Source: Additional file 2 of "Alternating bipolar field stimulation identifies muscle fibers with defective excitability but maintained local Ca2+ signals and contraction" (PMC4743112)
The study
The authors isolate single adult muscle fibers from the flexor digitorum brevis (a foot muscle) of wild-type C57BL/6 mice with collagenase, culture them on laminin-coated glass for 12-18 h, and study how they respond to electric field pulses of alternating polarity.

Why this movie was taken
It is part of the basic description of fiber contraction. Two untreated fibers are shown side by side, labelled UNI (left) and ALT (right), the authors' names for two groups of fibers sorted by their response. Imaging is transmitted light with a x10 objective; there is no fluorescent marker, so only shape and movement can be seen. Each fiber receives a pair of pulses (1 ms, 15 V/cm) of opposite polarity, 400 ms apart, from two remote platinum wires about 5 mm apart. The electrodes are not in view. Frames are 16.7 ms apart for 2 s, with a clock in each panel. Scale bars 100 µm.

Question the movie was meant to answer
Does each fiber move after each pulse, when, and which parts of it move? Do the two fibers differ?

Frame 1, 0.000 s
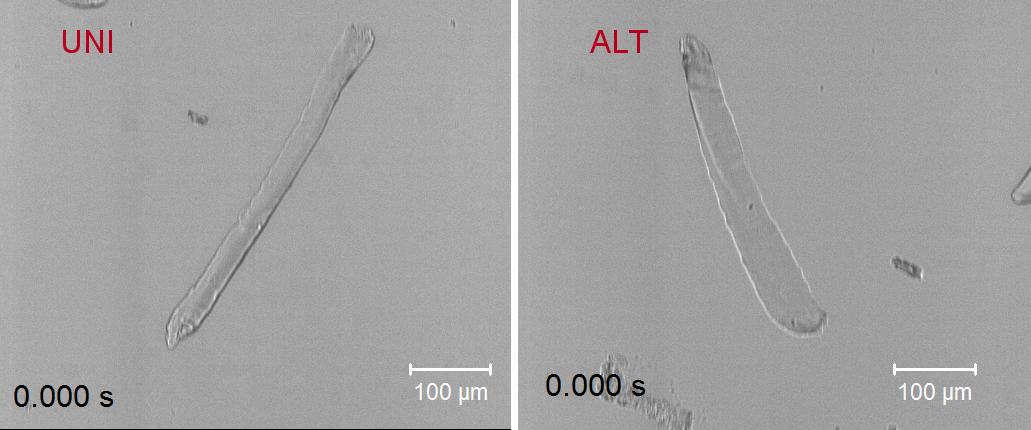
Each cell here is one adult mouse foot-muscle fiber, a multinucleate cylinder packed with sarcomeres and freed by collagenase from its nerve and tendons. Normally an action potential starts at the endplate near mid-fiber, spreads along the sarcolemma and into the transverse tubules, and trips the voltage sensor Cav1.1. This opens RyR1, and calcium released from the sarcoplasmic reticulum binds troponin, so myosin can pull on actin. SERCA then pumps calcium back and the fiber relaxes.

With no nerve, the remote field must do the exciting. It depolarizes the membrane facing the cathode and hyperpolarizes the side facing the anode, so reversing polarity swaps the two. A fiber that fires a propagated action potential should shorten along its whole length whichever side is depolarized first; one that responds only locally, or to only one polarity, probably has uneven or impaired excitability. The paired pulses test this, and 400 ms should leave time to relax between twitches.

Both fibers now look relaxed: they are extended, roughly 450 µm (UNI) and 400 µm (ALT) long, with smooth shafts and no contraction knots or blebs. Their rougher ends are probably former tendon junctions. One still frame cannot show excitability, and striations are not resolved at this magnification.

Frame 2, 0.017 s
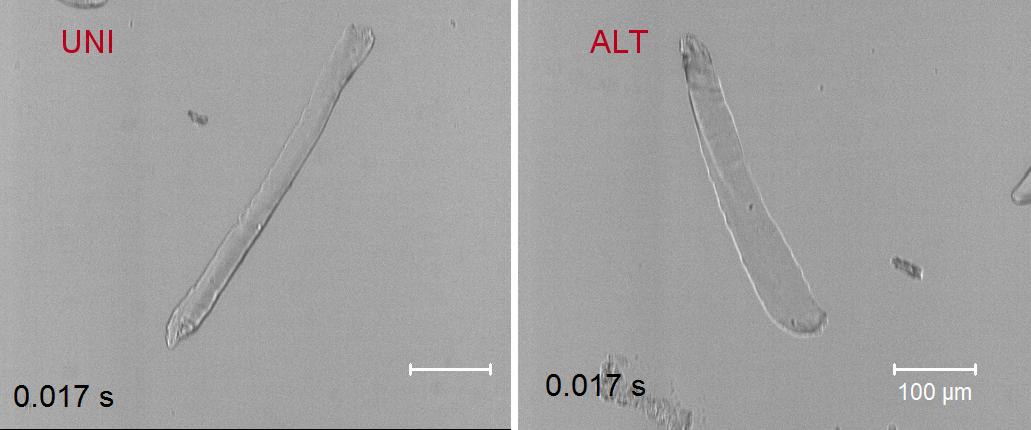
Both fibers stay at rest over this 17 ms: neither the ends nor the shaft edges of the UNI or ALT fiber shift, so no shortening has begun that this magnification can resolve. In fast mammalian muscle, the steps from action potential through calcium release to the first cross-bridge force take only a few milliseconds at room temperature or above, and an unloaded fiber would be well into shortening within one or two frames. The first pulse therefore probably has not arrived yet, or came only just before this frame. Since the movie carries no pulse marker, the stillness cannot be read as a failure to respond. It does give a resting baseline, with no spontaneous twitching in either fiber so far, against which later movement can be judged.

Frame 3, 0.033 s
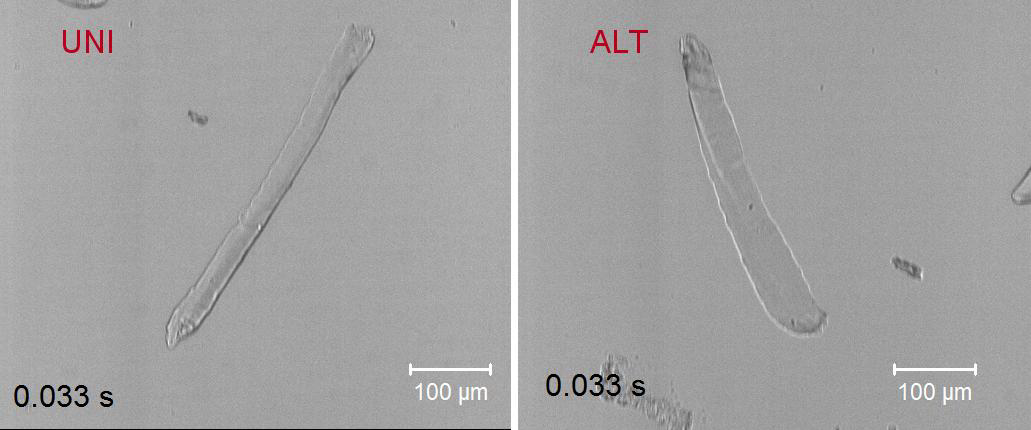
Both fibers are still relaxed 33 ms into the recording. Neither end of the UNI or ALT fiber has moved inward, and neither shaft has widened or bent, as it would if sarcomeres were shortening at constant cell volume.

This argues against the earlier possibility that a pulse came just before the previous frame. In that case both fibers have now had more than 16 ms to respond, longer than excitation, calcium release and the start of cross-bridge cycling normally take in fast mouse fibers. Most likely the first pulse is still to come, with troponin largely calcium-free and cross-bridges inhibited. Failure of both fibers to respond to an earlier pulse cannot be excluded without a stimulus marker, and movement too small for this magnification would also be missed. So far the two fibers do not differ in behavior.

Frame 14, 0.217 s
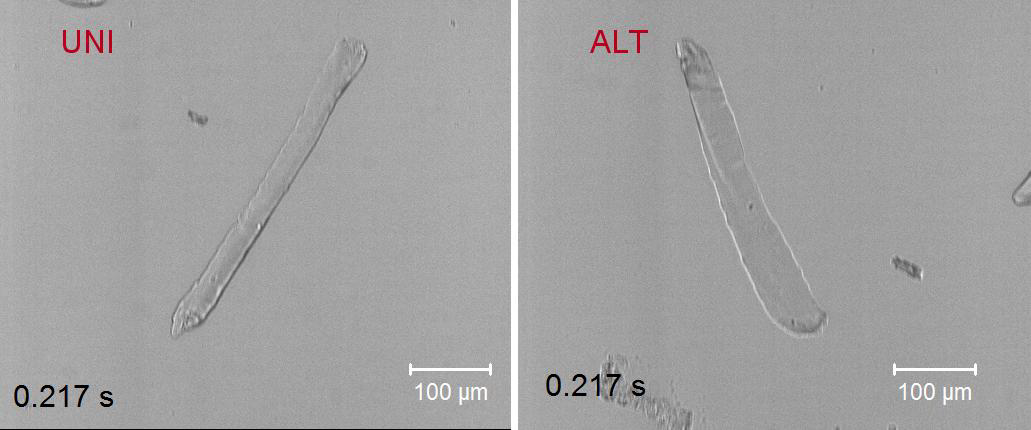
Both fibers have begun a twitch, and their activation already differs. They were still at rest at 0.183 s and shortened by 0.217 s, so the first pulse probably fell near 0.2 s. This supports the earlier view that the initial stillness was pre-stimulus baseline.

The UNI fiber pulls both ends inward, by roughly 10-20 µm each, while its middle stays put. Its total shortening is about 7%, and its slight bend straightens. This fits a propagated action potential triggering calcium release along the whole cell, since such a wave crosses a fiber this short in about a millisecond.

The ALT fiber draws in its narrower end by about 4-5 µm and bends it slightly toward the outer side of its curve. The neighboring shaft follows by 1-2 µm, and the broad end does not move. Conduction delay is too brief to explain this. Probably the field depolarized that end, activating Cav1.1 and calcium release locally without a propagated spike. The authors' companion calcium recording, apparently of the same two fibers, agrees: at 0.200 s calcium rises along all of the UNI fiber but only in the ALT fiber's narrow end, most on its outer flank. The broad end is therefore still because it is not activated, not because laminin holds it.

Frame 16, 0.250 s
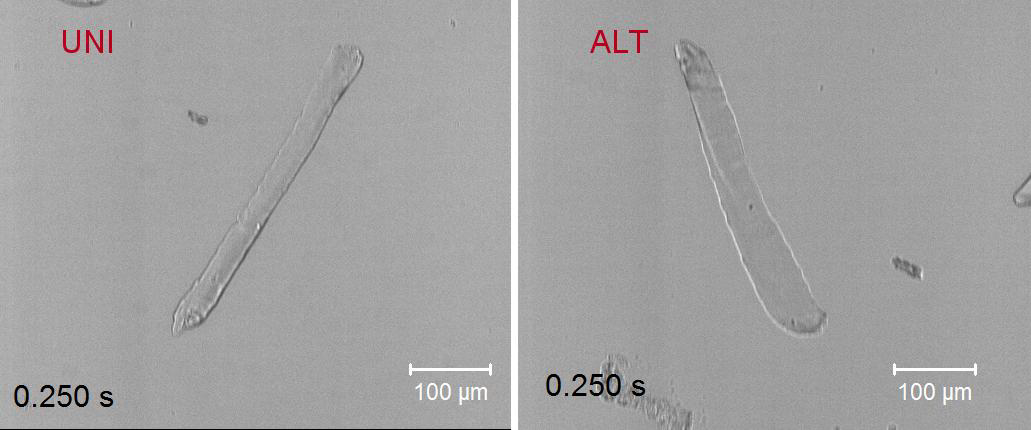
The UNI fiber keeps shortening but is now near the peak of its twitch. Both ends move farther inward, the upper one by about 10 µm and the lower one by only 2-4 µm, bringing total shortening to roughly 9-10%. Most of this happens by 0.233 s and little in the next 17 ms. In fast mouse fibers, the calcium transient peaks within milliseconds, so troponin is probably already losing calcium as SERCA and parvalbumin take it up. The remaining cross-bridges then roughly balance the elastic recoil and the drag of attachment to laminin. Unequal attachment could explain why one end travels farther, so this need not mean unequal activation.

The ALT fiber's narrower end moves another 2-3 µm, partly inward and partly sideways toward the outer side of the fiber's curve, and its shape distorts. The neighboring shaft is tugged by 1-2 µm, while the broad end stays in place. An end that bends as it draws in has probably shortened more on one flank than on the other. No contraction has spread along the cell some 50 ms after the presumed pulse, which supports a local response. Neither fiber visibly relengthens yet.

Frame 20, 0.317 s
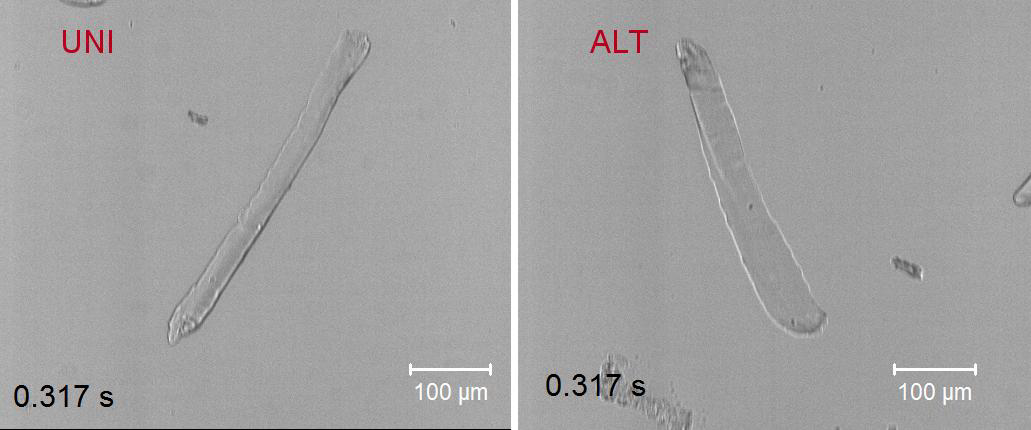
The UNI fiber is now relaxing. It holds near its peak until about 0.267 s, then relengthens fastest over the next frame and more slowly after that. By 0.317 s the upper end has moved out by roughly 20 µm and the lower by about 10 µm, recovering most of the shortening. Both ends recoil together, as expected if the whole cell was activated and is now switching off. SERCA has probably cleared enough calcium for troponin to block new cross-bridges, letting titin and stretched laminin attachments pull the sarcomeres back. The slowing fits declining recoil plus a few cross-bridges still detaching.

The ALT fiber has only started to recover. Its narrower end has come back by 1.5-3 µm and is still displaced inward and bent to one side, while its broad end stays put. Lingering calcium is an unlikely reason: in the companion calcium recording, apparently of the same cells, the signal at this end has fallen close to baseline by now, about as far as in the UNI fiber. A small local contraction probably stores too little elastic energy for quick recoil. If the first pulse came near 0.2 s, the second is due near 0.6 s.

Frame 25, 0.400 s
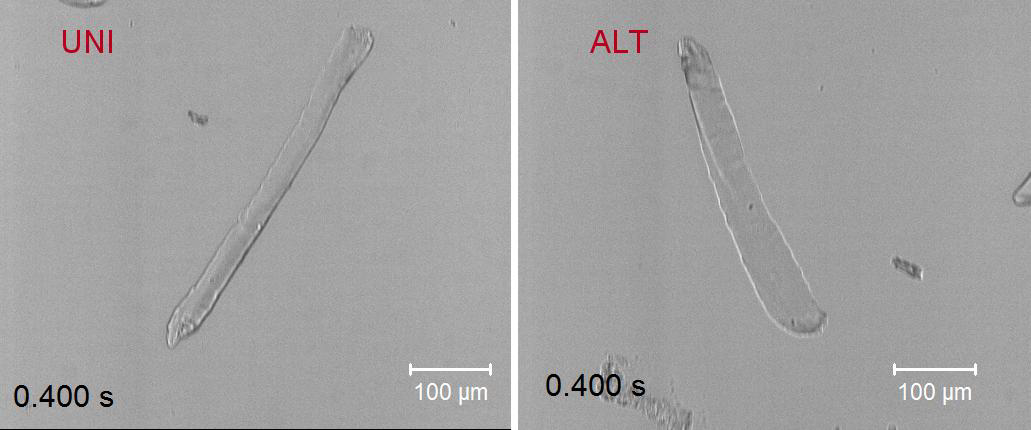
The UNI fiber is finishing its relaxation in a slow tail. Both ends still creep outward, the upper by roughly 7 µm and the lower by about 3 µm over 83 ms, far slower than the recoil just after the peak, and the cell is close to its resting length. Few cross-bridges probably remain, so this tail may be weak passive recoil from titin and laminin attachments working against internal viscosity and drag. A little residual calcium, cleared slowly by SERCA, could give the same time course, and shape alone cannot separate the two.

The ALT fiber's narrower end eases outward by about 2 µm and its shaft settles back by less than 1 µm, while its broad end stays put. The local contraction is therefore relaxing too, only slowly.

Neither fiber twitches again, so the movie shows no repetitive firing after the first response. Both should be nearly relaxed before the second pulse, expected near 0.6 s.

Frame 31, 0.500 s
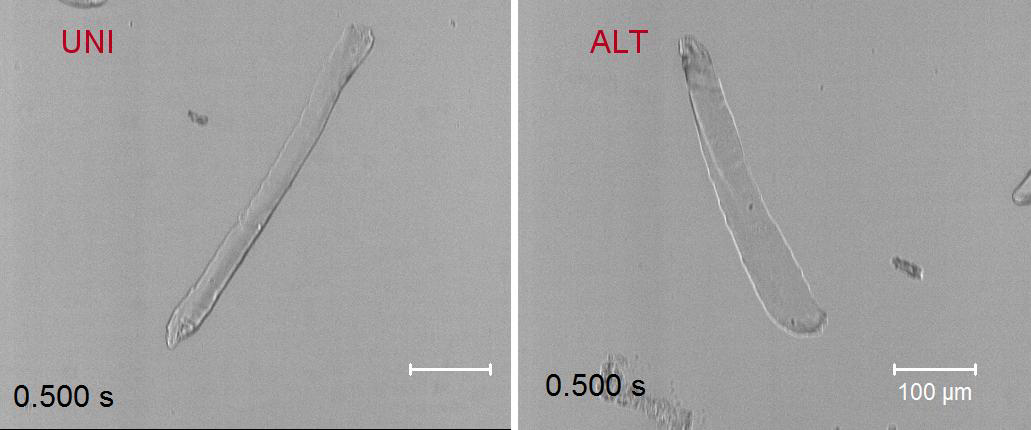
The UNI fiber is now essentially at rest, about 300 ms after the presumed first pulse. Its upper end eases out by the last 2-3 µm and its lower end by about 1 µm, and its slight resting bend is back. The slow tail of relaxation has therefore almost run out. Troponin is probably largely calcium-free again and few cross-bridges remain, although shape cannot show whether SERCA has brought calcium fully back to its resting level.

The ALT fiber's narrow end also completes most of its recovery, moving outward by about 1.5 µm to within 1-1.5 µm of where it began, while its broad end holds still. The small local contraction has left no progressive shortening or lasting knot.

Neither fiber twitches spontaneously. The second, opposite-polarity pulse, expected near 0.6 s, should thus meet mechanically quiet cells, and a difference between the two responses could not easily be blamed on an unfinished first twitch.

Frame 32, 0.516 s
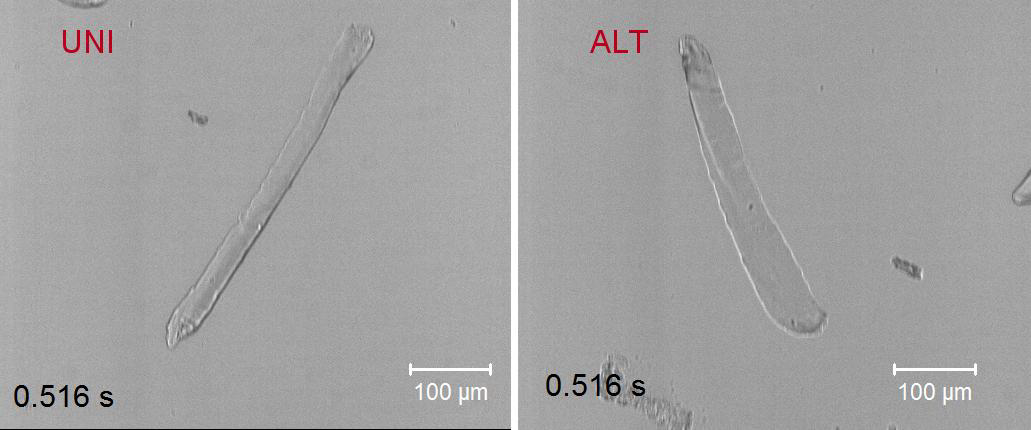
Both fibers stay at rest over this 17 ms. Neither end of the UNI or ALT fiber moves, and neither shaft widens or changes its bend, so no new contraction has begun and the UNI fiber's slow relengthening is now too small to detect. This fits a second pulse that has not yet arrived, as expected if it comes near 0.6 s.

The membrane should also be ready for that pulse. In mammalian muscle, sodium channels recover from inactivation within several milliseconds of a single action potential, far less than the roughly 300 ms since the presumed first pulse. If the UNI fiber fails next time, ordinary refractoriness would therefore be an unlikely reason. The stillness itself shows only mechanical quiet and does not test excitability in either cell.

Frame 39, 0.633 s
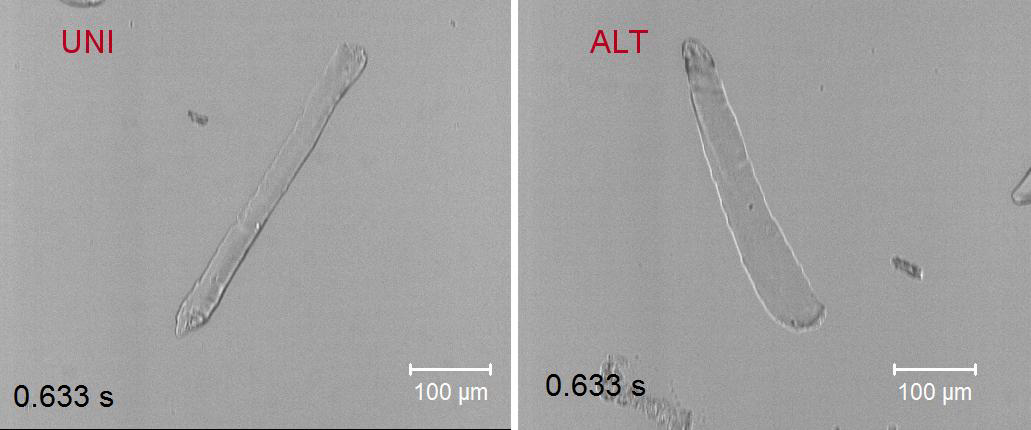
Both fibers are twitching again, as expected for a second pulse near 0.6 s. The UNI fiber is almost unmoved at 0.600 s, then shortens fastest by 0.616 s and more slowly by 0.633 s. Its upper end has drawn in about 25 µm and its lower end about 15 µm, roughly 9% in total, while mid-fiber nearly holds still. The similar response to reversed polarity supports a propagated action potential: either side can start it, and calcium release then recruits the whole cell.

In the ALT fiber, the broad end now retracts by 8-9 µm. It stayed put after the first pulse, so firm adhesion cannot explain its earlier stillness. The reversed field probably depolarizes this end and activates Cav1.1 there. The narrow end also shifts inward by about 5 µm, and the shaft moves 3-5 µm sideways toward the inner side of its curve, so the bowed cell straightens. This looks like the active end pulling the rest of the cell along: in the companion calcium recording, apparently of the same fiber, calcium rises at 0.600 s in the broad end only and not at all in the narrow one. The activated end has thus switched with polarity, although the narrow end moved both times.

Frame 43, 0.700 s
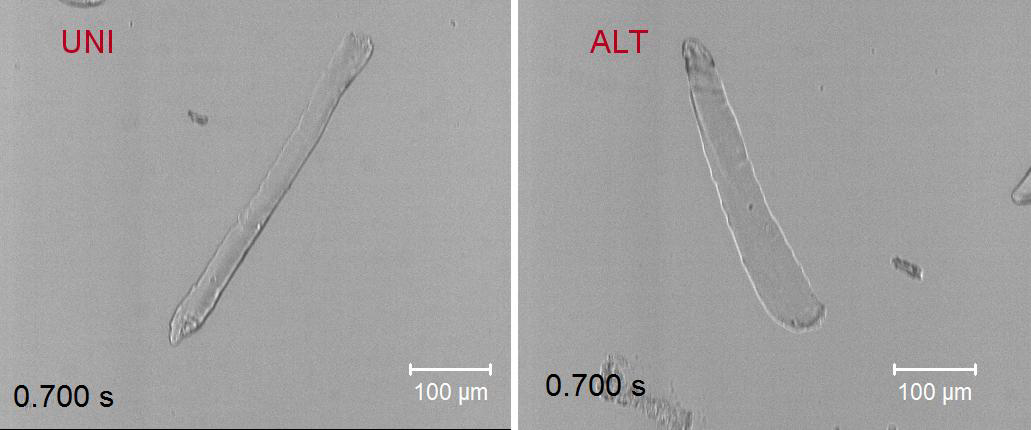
The UNI fiber is relaxing from its second twitch along nearly the same course as the first. It holds near peak shortening until about 0.650 s, lengthens a little by 0.666 s, then recoils faster. By 0.700 s its upper end has moved out by roughly 15-18 µm and its lower end by about 10-13 µm, recovering most of the shortening, and its slight bend is returning. Matching size and timing under opposite polarities suggests that the field only triggers the spike. Calcium release and its removal by SERCA and parvalbumin then set the twitch, with no visible fatigue after one prior contraction.

The ALT fiber hardly moves: each end stays within about 1 µm of its drawn-in position, and its shaft stays shifted to one side. No contraction has spread along the cell about 100 ms after the presumed pulse, which favors local activation. The lack of clear recoil resembles its first response and fits little stored elastic energy pulling against laminin drag. Slow calcium clearance is unlikely to be the cause, because in the companion calcium recording, apparently of the same cell, the broad-end signal has already lost more than 90% of its rise by 0.700 s, no slower than in the UNI fiber.

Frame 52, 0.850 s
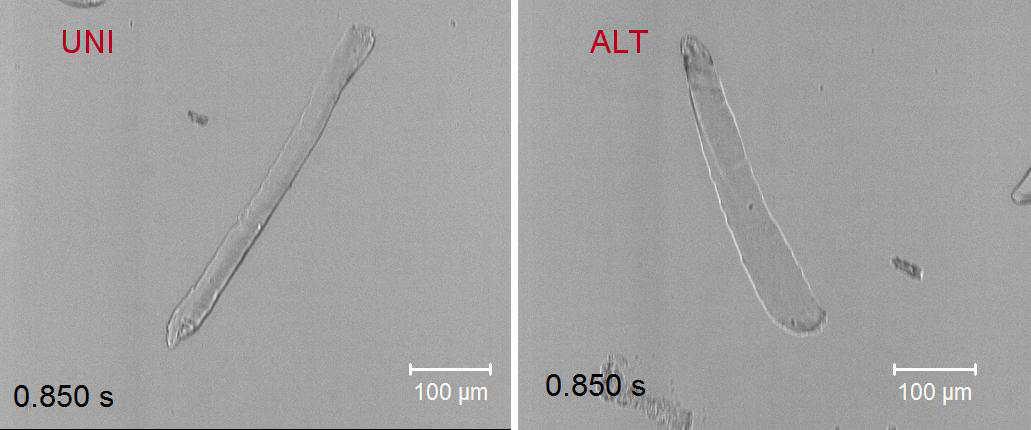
Both fibers are in the slow phase of relaxation after the second twitch. The UNI fiber's upper end moves out by about 10 µm and its lower end by about 5 µm. More than half of this is over by 0.733 s, and the rest is a creep that brings the cell close to its resting length and bend. This repeats the first twitch's tail, so either polarity appears to be followed by similar calcium removal and weak passive recoil.

The ALT fiber now recovers measurably. Its broad end eases outward by about 6 µm and its narrow end by about 3 µm, while the shaft slides 1.5-2 µm back toward its resting curve. The broad end's contraction is therefore reversible, and the narrow end and shaft return as its pull falls away. The barely detectable recoil at 0.700 s was slow relengthening rather than none. Since calcium there had already fallen in the companion recording, the slowness is probably mechanical: a small contraction leaves little elastic force to overcome laminin drag.

Neither fiber twitches again, so no repetitive firing is apparent.

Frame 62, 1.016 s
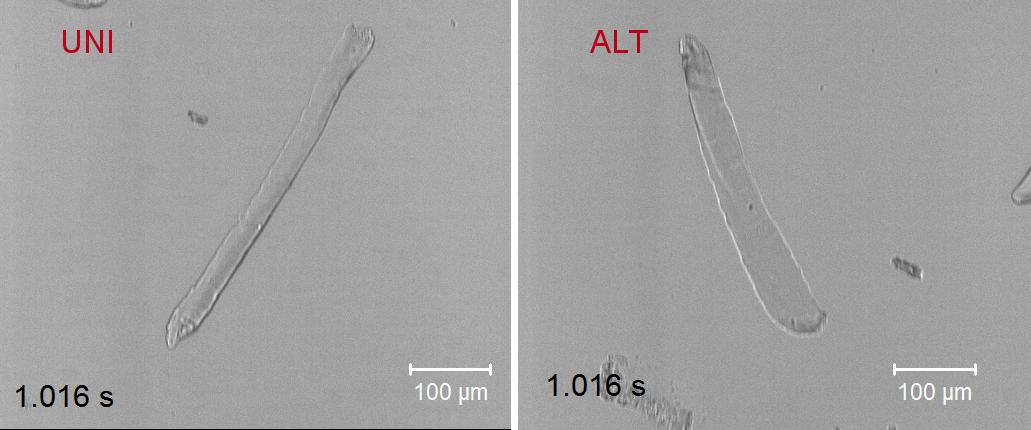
The UNI fiber has returned to mechanical rest about 400 ms after the presumed second pulse. Its ends, shaft and slight bend hold still within a micrometer or two, so the creep seen up to 0.850 s has largely run out. The ALT fiber is finishing more slowly: its broad end moves out by another 1.5 µm, its narrow end by 1-3 µm, and its shaft slides the last 1.5-2 µm sideways, leaving the cell within about a micrometer of its starting shape. Few cross-bridges probably remain in either cell, although shape cannot show whether SERCA has restored resting calcium.

Neither fiber twitches near 1.0 s, when a third pulse would fall if the 400 ms spacing continued. This fits a single pair of pulses, and it shows that the earlier contractions followed stimulation rather than a spontaneous rhythm. The ALT fiber keeps no lasting shortening or contraction knot at either end, so its small, end-restricted activation does not look like progressive injury, though subtler membrane or t-tubule defects would not be visible here.

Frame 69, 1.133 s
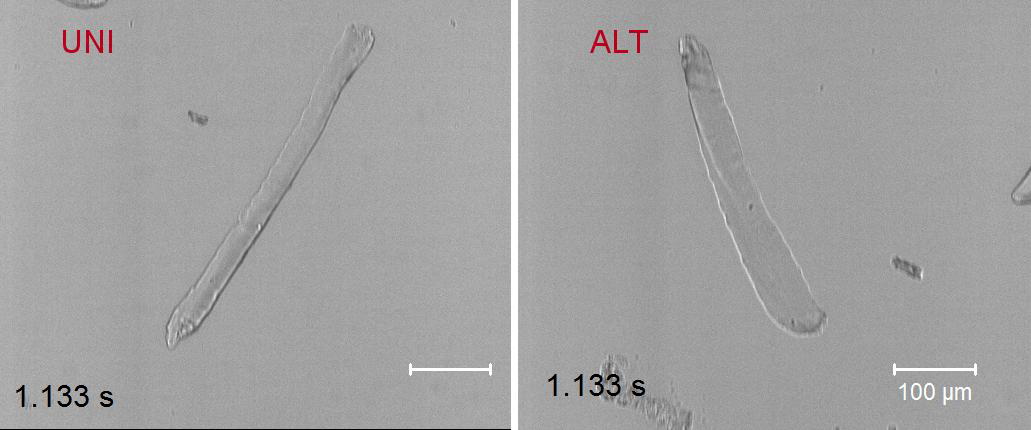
The UNI fiber stays at mechanical rest over these 117 ms, with its ends, shaft and slight bend holding their positions. The ALT fiber is nearly still: its narrow half drifts by less than a micrometer, slightly past its starting position, and its broad end closes its last half micrometer. A drift this small and smooth is probably passive settling on the laminin after the pull of the contracted end is gone, not a new contraction.

This makes the case for a single pulse pair firmer. The UNI fiber was clearly shortening within about 17-33 ms of 0.6 s, so a pulse at 1.0 s that excited it should have moved it well before now. Neither cell shows a delayed or spontaneous contraction more than 500 ms after the presumed second pulse. Calcium near the myofilaments is therefore probably low enough for troponin to keep cross-bridges inhibited, although shape cannot measure calcium, and without a stimulus this quiet says nothing more about how the two fibers differ in excitability.

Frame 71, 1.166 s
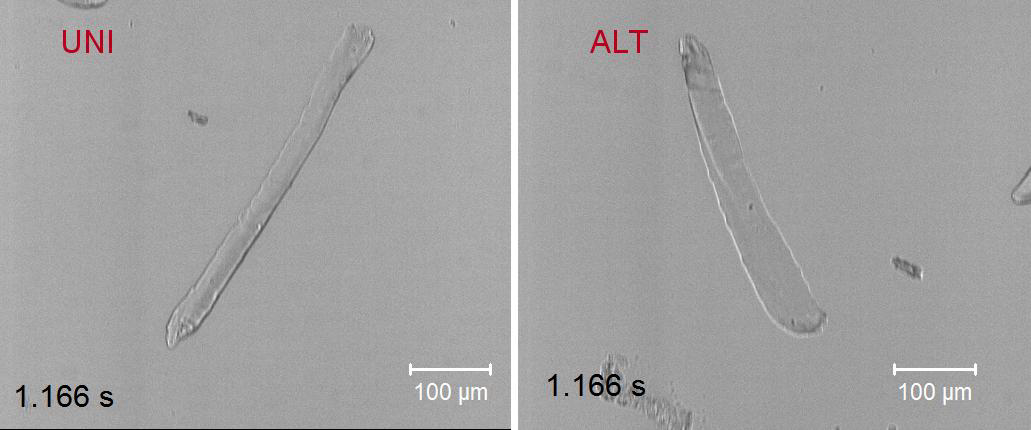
Both fibers remain at mechanical rest over these 33 ms. Neither end of the UNI or ALT fiber moves, and neither shaft widens or changes its bend, so no sarcomere shortening large enough to see at this magnification has occurred. Cross-bridges are probably still held off by calcium-poor troponin, with titin and the laminin attachments keeping each cell at its resting length.

The quiet has now lasted more than 550 ms since the presumed second pulse, well beyond the 400 ms that separated the pair. Neither membrane therefore appears to be firing on its own, and the ALT fiber's end regions show no after-contraction that would suggest a lasting local calcium leak, although a leak too small to activate the myofilaments would be invisible here. With no stimulus, this interval adds nothing to the comparison of the two fibers' excitability.

